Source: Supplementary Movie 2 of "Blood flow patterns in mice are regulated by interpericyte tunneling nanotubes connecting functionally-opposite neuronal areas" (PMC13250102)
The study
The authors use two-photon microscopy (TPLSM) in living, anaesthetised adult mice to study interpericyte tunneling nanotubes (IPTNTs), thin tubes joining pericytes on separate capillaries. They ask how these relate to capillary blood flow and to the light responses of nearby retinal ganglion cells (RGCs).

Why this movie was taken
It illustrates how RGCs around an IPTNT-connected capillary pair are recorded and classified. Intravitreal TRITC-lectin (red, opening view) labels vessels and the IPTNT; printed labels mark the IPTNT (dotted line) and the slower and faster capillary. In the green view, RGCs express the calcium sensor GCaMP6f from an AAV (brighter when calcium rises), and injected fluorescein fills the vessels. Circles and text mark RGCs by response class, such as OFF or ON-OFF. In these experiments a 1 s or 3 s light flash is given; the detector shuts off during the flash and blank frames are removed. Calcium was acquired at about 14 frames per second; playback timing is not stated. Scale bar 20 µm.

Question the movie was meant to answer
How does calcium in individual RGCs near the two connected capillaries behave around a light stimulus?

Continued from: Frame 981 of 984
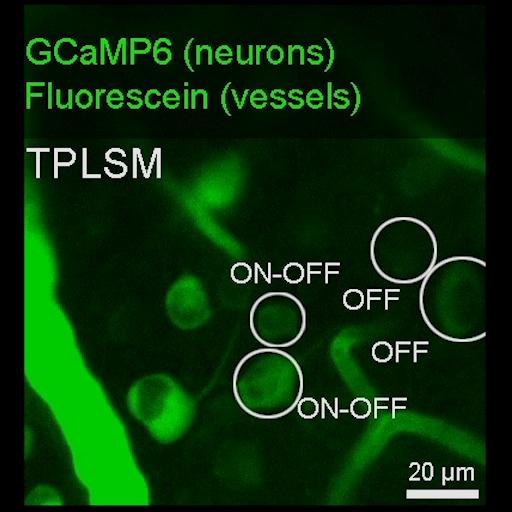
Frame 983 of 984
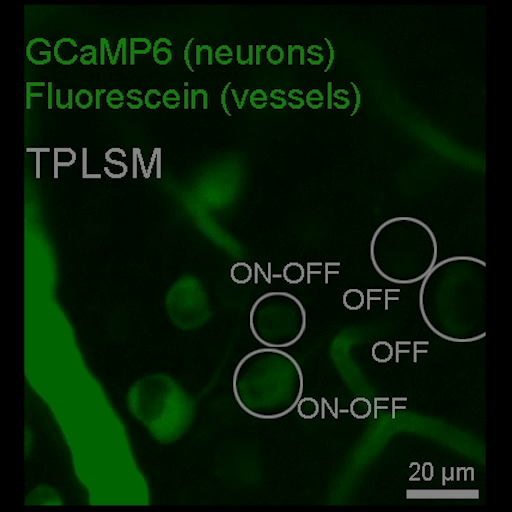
The retina does nothing new here: RGC somata, plasma dye and labels all dim by a similar proportion in the closing fade, so calcium is not being cleared and perfusion is not falling. Every cell, both capillaries and the wide vessel keep their outlines.

The still view does make me doubt that the "touching somata" beside the wide vessel are two cells. The dark round area, roughly 10 µm across, has a thin rim that runs into the brighter crescent, and the fine process leaves from that crescent. One RGC just under 20 µm wide, with an off-centre nucleus that excludes GCaMP6f and most of its cytoplasm on the process side, would explain this at least as well. A small notch in the outline still allows two overlapping cells, and only a depth series could decide. The authors leave this structure unclassified, so their sorting by response class is unaffected.

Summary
Two superficial retinal capillaries are linked by a lectin-positive IPTNT nearly 30 µm long with no visible plasma channel (frames 1–81, 473–475). Nearby RGCs, probably driven by bipolar cells, take up calcium when they fire, and GCaMP6f reports it. In the first recording, several RGCs dimmed in the first 5 s, rose together at the flash near 15 s, then cleared at different times, from a few seconds to about 15 s later. In the second, cells again dimmed at the start, several rose at the flash near 14 s, and most were at background within 5 s. Two ON-OFF cells between the IPTNT and the touching somata instead fell to about half their earlier level, rose to a peak near 28 s and declined slowly. The authors labelled three ON and two ON-OFF cells near the slower capillary and two ON-OFF and two OFF near the faster; one ON-OFF cell is in both groups, so eight cells were sorted. No clear diameter change appeared. Activity could place different demands on the linked capillaries, but neither flow nor pericyte calcium was measured.

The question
RGCs near both capillaries change calcium around the flash, each cell with its own pattern: fast and brief (the lower ring-like OFF cell), fast and long (the ON-OFF neuron and the large ON soma near the slower capillary), suppressed with a delayed rise (two ON-OFF cells), or no clear response (one ON soma and one OFF cell, despite their labels) (frames 219–327 and 677–805). Vessels and non-responding somata stay nearly level and in place at the flash, so the responses are unlikely to be focus shifts; a real jolt at 40 s changes cells and vessels together (frame 815). The ON/OFF classes come from the authors' labels (frames 417 and 925). I cannot derive them, because the hidden flash period merges onset and offset responses and each recording shows one flash. Traces from repeated flashes, with the flash timing resolved, would be needed.

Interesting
First, several RGCs begin both recordings bright and dim within about 5 s (frames 145–219, 607–677). Two-photon light can excite photopigments, and other retinal studies wait 15 to 30 s after the laser starts (PMC9276698, PMC11717361), so early baselines could mislead. Moderately confident. Vary laser power and pre-scan time, or block photoreceptor input.

Second, the larger ON-OFF cell dips after both flashes and recovers; in the second recording it and its smaller neighbour rebound above their starting level about 14 s after the flash, while the capillary beside them stays level (frames 223–327, 681–805). Inhibition followed by rebound firing is a possible cause. Moderately confident that it is neural, less that light causes it, since there are only two flashes. Repeat flashes, include no-flash trials and block inhibition.

Third, the large ON soma overlaps the slower capillary, and its process passes the wall (frames 473–475). Close apposition might let its activity reach that capillary quickly, though glial endfeet normally intervene. Overlap is certain only in projection; signalling is a guess. A depth series or electron microscopy would test contact, and stimulating this cell while imaging pericyte calcium and flow would test signalling.

